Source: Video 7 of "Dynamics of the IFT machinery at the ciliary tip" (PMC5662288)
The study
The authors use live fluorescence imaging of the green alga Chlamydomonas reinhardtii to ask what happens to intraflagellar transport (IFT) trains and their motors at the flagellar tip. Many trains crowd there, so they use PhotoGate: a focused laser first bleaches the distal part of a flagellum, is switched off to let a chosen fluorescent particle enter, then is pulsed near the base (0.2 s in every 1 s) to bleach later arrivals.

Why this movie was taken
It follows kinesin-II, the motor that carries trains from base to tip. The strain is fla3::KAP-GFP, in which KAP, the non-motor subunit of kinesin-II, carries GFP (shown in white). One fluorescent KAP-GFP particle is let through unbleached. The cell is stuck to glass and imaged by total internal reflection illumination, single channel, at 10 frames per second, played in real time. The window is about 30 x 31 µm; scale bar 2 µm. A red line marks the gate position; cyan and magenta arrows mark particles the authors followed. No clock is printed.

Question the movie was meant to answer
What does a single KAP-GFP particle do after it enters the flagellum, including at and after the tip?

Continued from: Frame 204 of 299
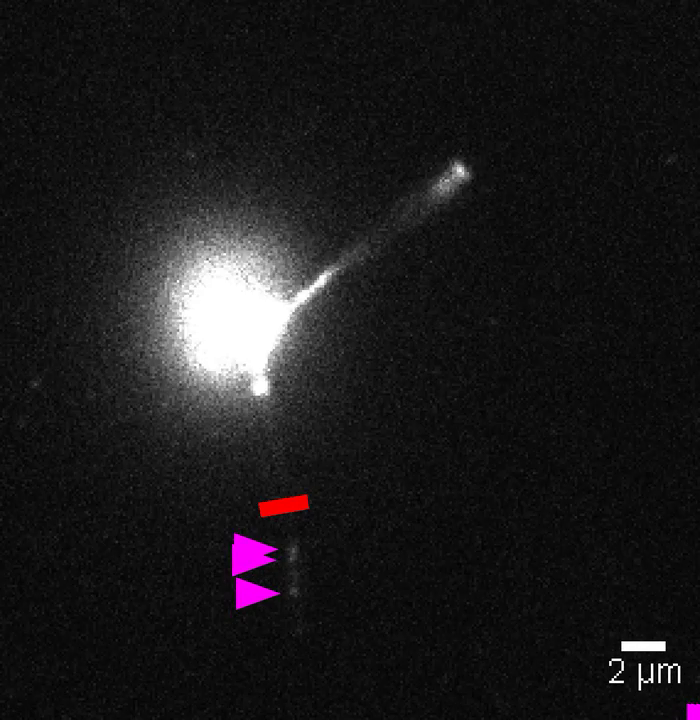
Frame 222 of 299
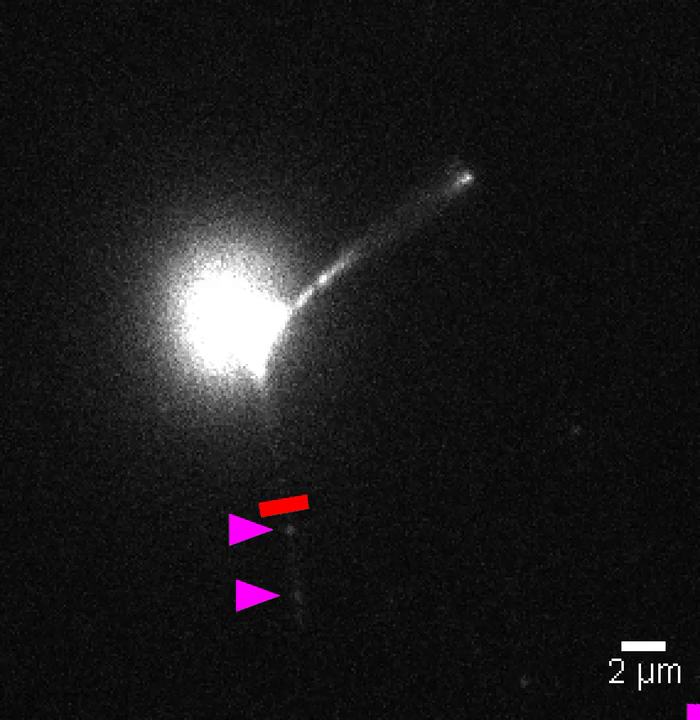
Released kinesin-II continues to shift about, and its farthest portion is working back toward the base. That KAP-GFP group moves from about 3.8 to 4.4 µm from the tip over 0.4 s and lies at 4.7 µm at the end, about 1 µm short of the gate. In between, the farthest mark sits only 3.3 µm out, but a faint signal remains near 4.8 µm, so this is probably a different spot rather than a large reversal. The net pace, about 1.5 µm/s, is slower than typical dynein-driven return, but over so short a stretch a slow baseward drift could be either diffusion or slow transport. The group nearest the tip behaves differently: it wanders to about 2.5 µm and ends near 1.7 µm, almost where it began, which favors diffusion. Three marked signals become two, through overlap, bleaching or loss of focus.

The gate pulse removes the bright basal signal, and no distinct successor emerges within about 0.4 s. In the ungated flagellum, a proximal punctum advances outward at about 2 µm/s, maintaining the anterograde pace.

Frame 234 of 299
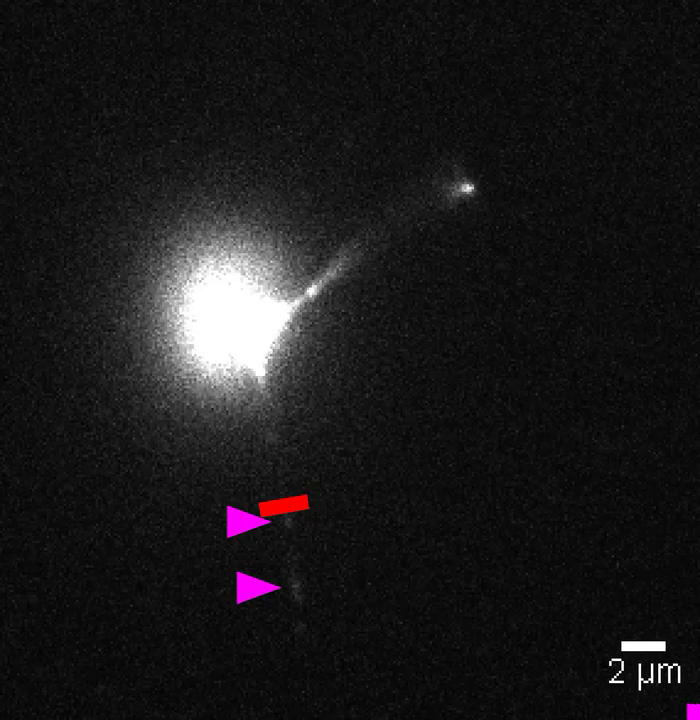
Released kinesin-II is still wandering, and its farthest portion has come close to the gate by an uneven path. That KAP-GFP group stays about 4.5 to 4.7 µm from the tip for 0.2 s, is fainter and near 4 µm in the next 0.1 s, and then lies 5.1 µm out, about 0.7 µm short of the gate. A step of about 1 µm in 0.1 s is much faster than dynein-driven transport and follows a tipward shift, so diffusion remains the better account, although swapped faint spots could exaggerate it. The tipward group moves independently, from 1.7 out to 2.5 µm and back to 2.1. A faint unmarked signal near the tip may be another motor.

At the gated base, a dim KAP-GFP punctum moves outward at roughly 2.5 µm/s, so a little motor is entering at the normal pace, but no bright one follows. In the ungated flagellum, one punctum advances and a brighter one emerges behind it, so the cell is still loading motor there. Its outer shaft fades while the tip stays bright, probably another arch.

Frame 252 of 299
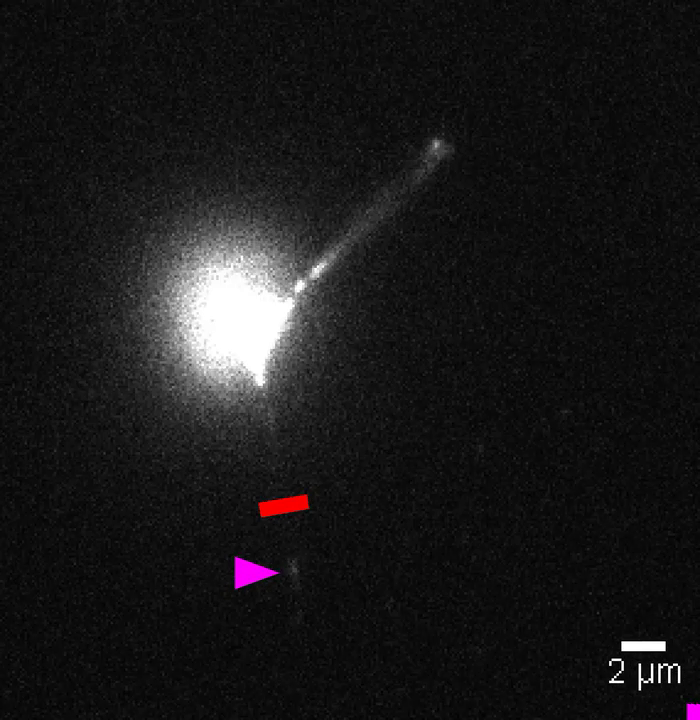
Kinesin-II's most proximal released portion has been lost from view at the gate, while the other keeps wandering without heading home. The first KAP-GFP group stays about 5 µm from the tip for 0.1 s and is no longer marked or visible from the next gate pulse onward. Bleaching is the likeliest cause, since it lay within about 1 µm of the gate, a distance at which the first pulse also removed a punctum, although it could have crossed to the base or dimmed below detection; completed return is therefore not shown.

The remaining group moves from about 2.1 to 2.9 µm from the tip within 0.3 s, then stays near 2.8 µm for another 0.3 s, in which dynein-driven return would cover about 1 µm. This stall weighs against continuous dynein-driven return and remains compatible with diffusion. Faint signal on its tipward side may be another motor.

Only a weak streak extends from the gated base, so visible entry remains sparse. The ungated flagellum regains its shaft signal on straightening, supporting the arch explanation, then swings aside; two KAP-GFP puncta about 1 µm apart near its base show that motor loading continues.

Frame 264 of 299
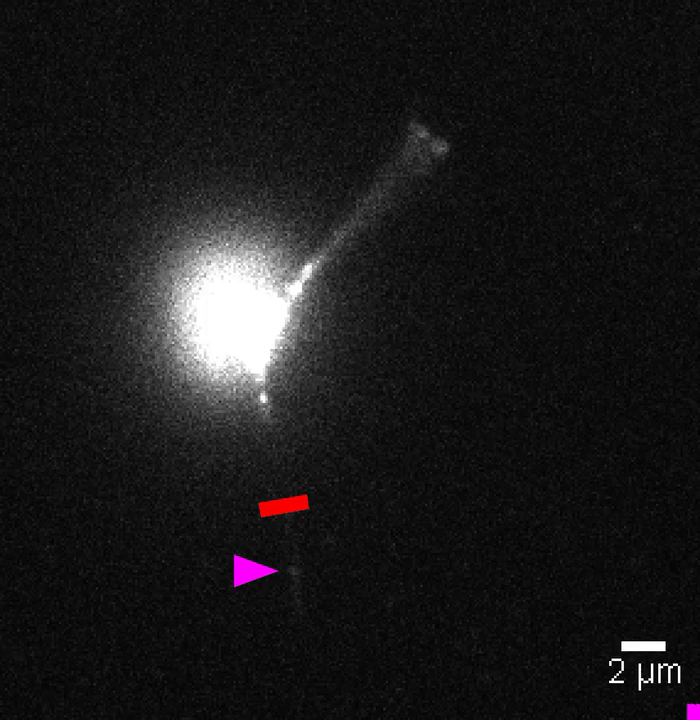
The last marked kinesin-II group has become almost stationary, neither returning to the base nor wandering widely. The KAP-GFP spot stays about 2.7 to 3.0 µm from the tip for 0.4 s, adding to the stall already seen. A dynein-driven train would normally cover more than 1 µm in that time. Free diffusion at 0.3 to 1 µm²/s would typically move it about 0.5 to 0.9 µm, so the pause is only somewhat longer than expected: the motor may have transiently bound the axoneme, but chance is also possible. The spot is dimmer at the end, probably through bleaching. Weak signal persists tipward, briefly as a spot near the tip, so this may not be the only motor remaining.

At the gated base, a bright KAP-GFP punctum emerges from the cell body and moves outward at about 1.9 µm/s, so entry of bright motor has resumed after the sparse period. The ungated flagellum still carries paired proximal puncta, showing continued loading, while its distal half straightens briefly and then sweeps again, splitting and blurring the tip signal.

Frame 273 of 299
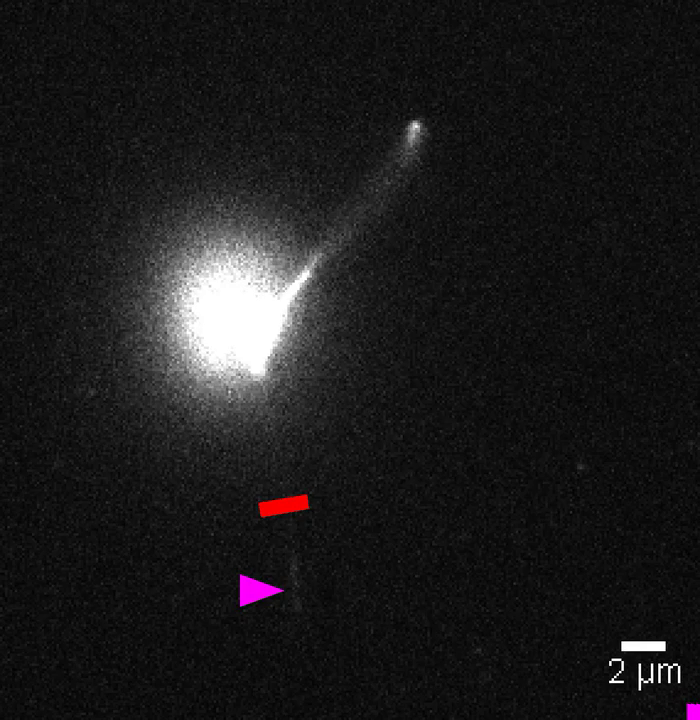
The last marked kinesin-II group has left its near-stationary position, and its KAP-GFP spreads toward the tip. It shifts about 0.3 µm tipward just before the gate pulse. After the glare, 0.2 s later, it is a faint streak between roughly 1.3 and 2.9 µm from the tip, marked near 2 µm. A full tipward run of 0.9 µm in 0.3 s would match the outbound pace of a train, so the motor could have rejoined one, but the streak leaves its position too uncertain to show that. A spread of this size is also within what diffusion can produce, and there is no sign of dynein-driven return.

At the gated base, the KAP-GFP punctum advances at about 2.3 µm/s until the gate pulse removes it. The ungated flagellum's split tip signal resolves into a single bright spot, supporting motion during exposure rather than motor redistribution. Its outer shaft then bends and dims again, probably lifting from the glass, while its base stays loaded with motor.

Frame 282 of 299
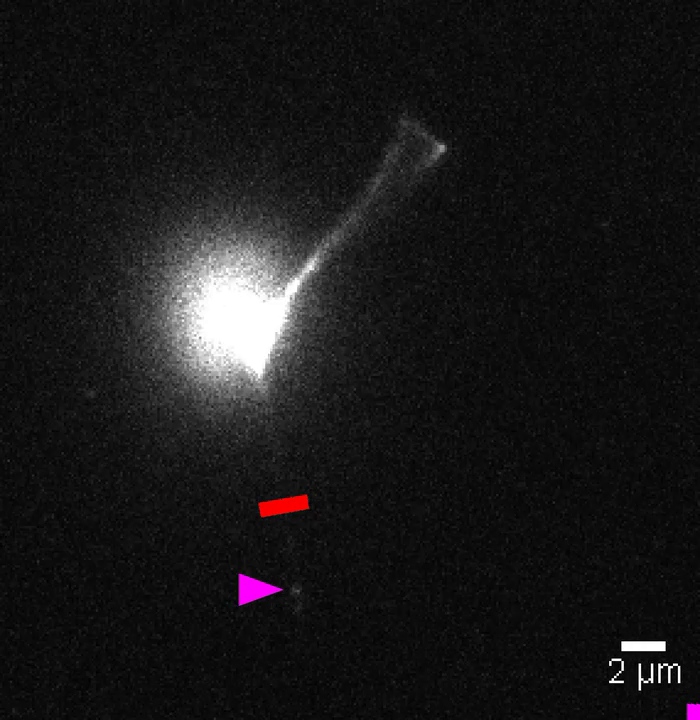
The last marked kinesin-II group stays near one position, so a ride on an outbound train is unlikely. The KAP-GFP signal remains about 2 µm from the tip for 0.3 s, shifting only about 0.2 to 0.4 µm baseward and back, close to the positional uncertainty of so faint a spot. At the anterograde pace it should have gained another 0.7 µm, and dynein-driven return would have carried it about 1 µm the other way. Its change from a streak to a compact spot suggests slower motion, perhaps transient binding to the axoneme, though constrained diffusion or chance is possible. Weak signal about 1 µm tipward may be another motor.

No distinct punctum leaves the gated base; only its edge extends slightly. In the ungated flagellum, a proximal punctum moves outward with another behind it, so loading continues. Its shaft regains signal, then its distal half swings about 2 µm, blurring into a fan whose brighter edges probably mark the turning points of the bend.

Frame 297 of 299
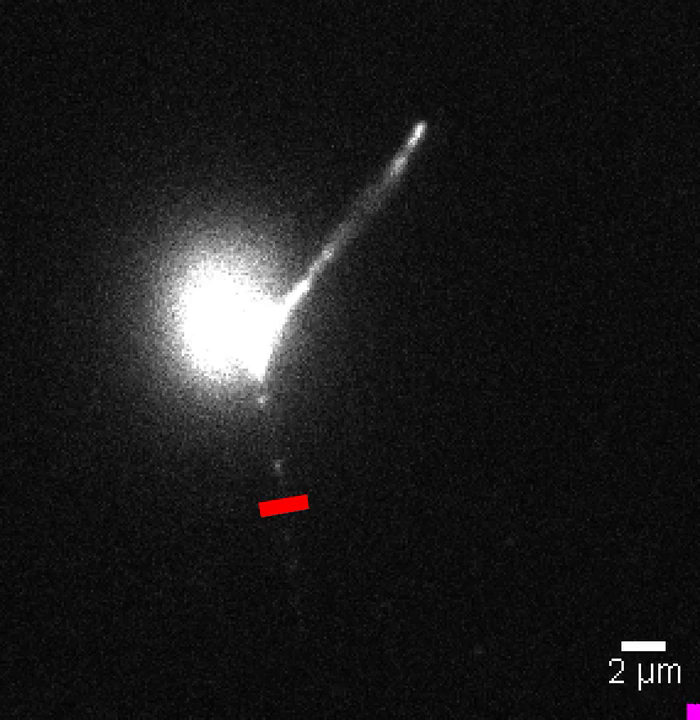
Kinesin-II in the last marked group stays about 2 µm from the tip for roughly another 0.3 s, stretching into a faint streak, and then appears as a spot nearly 1 µm baseward only 0.1 s later. The KAP-GFP is then no longer marked, with only a trace near its last position, so bleaching or loss of focus fits better than completed return. A shift of about 9 µm/s is too fast for dynein; it fits diffusion after a pause, perhaps with brief binding, or a second spot coming into view.

At the gated base, a dim KAP-GFP punctum appears about 3 µm from the cell body within 0.1 s, too far even for normal anterograde transport. It was probably out of the TIRF field or incompletely bleached, although returning motor is possible. It advances unevenly, about 0.8 µm in 0.4 s, while a second emerges behind it at about 2.1 µm/s.

The ungated flagellum straightens, bends and straightens again, its tip signal now compact. Overall, the movie favors outward transport, release at the tip and diffusion, without showing a continuous return to the cell body.

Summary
Kinesin-II hauls an IFT train outward along the axoneme, is released at the tip, and then wanders in the outer flagellum in a way that fits diffusion. Each recorded image fills three file frames, so the 299 frames cover 10 s and gate pulses fall 1 s apart.

The marked KAP-GFP runs outward at a steady 2.5 µm/s without clear reversal, close to the usual 2.2 µm/s [PMC7652414], and stops at the likely tip by 2.3 s (frame 69). Separation begins about 1 s later (frame 99). Most of the tip signal leaves at 3.8 s (frame 114) and the rest by 5.4 s (frame 162), by which time at least three groups are spread along the shaft. One nears the gate at 7.8 s (frame 234), then is lost, probably bleached. The last stays in the outer flagellum and fades near 9.9 s. Meanwhile, the cell body keeps loading both flagella, at up to about 2.4 µm/s.

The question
The movie answers this partly. Kinesin-II enters by directed transport (frames 1–69) and rests at the likely tip for about 1.5 s for most of its KAP-GFP and about 3 s for the remainder. It leaves in portions that move in both directions at unequal paces, with pauses (frames 114–297). The farthest portion takes about 4.4 s to gain 5 µm, a net 1.1 µm/s, against 3.6 µm/s for retrograde IFT [PMC7652414]. The pace alone is weak evidence, since short stretches reach 2 µm/s. Stronger are the two-way movements and the jumps too fast for dynein; in the same study's dynein movie, labelled dynein instead leaves the tip in steady, one-way tracks. This favors detachment and diffusion, crudely 0.3–1 µm²/s. Arrival at the cell body is not shown. Spot identities are uncertain, and some apparent reversals come from marks moving between faint neighboring spots.

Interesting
1. One arriving particle yields three, briefly four, KAP-GFP groups (frames 114–204). Each is much dimmer than the parent, and just after separation their combined brightness is near what the tip held. A train probably carries several motors, released independently. Confidence is moderate, since residual unbleached motor could add spots. Counting bleaching steps before and after arrival, and measuring individual tip dwell times, would test this.

2. Released kinesin-II sometimes stalls for about 0.6–0.7 s (frames 243–266, 273–293). Motors may bind the axoneme transiently yet stay inactive. Confidence is low; slow diffusion, faint signal or chance could explain it. Faster single-molecule tracking, with mutants that block autoinhibition or microtubule binding, would help.

3. The ungated flagellum keeps its bright tip and outward-moving proximal puncta, one at about 2.3 µm/s (frames 153–177), while its distal half bends (frames 72–297). Motor supply probably tolerates bending. Confidence is moderate, because the shaft often leaves the TIRF field. Comparing KAP-GFP flux and tip intensity in paralyzed mutants would test it.

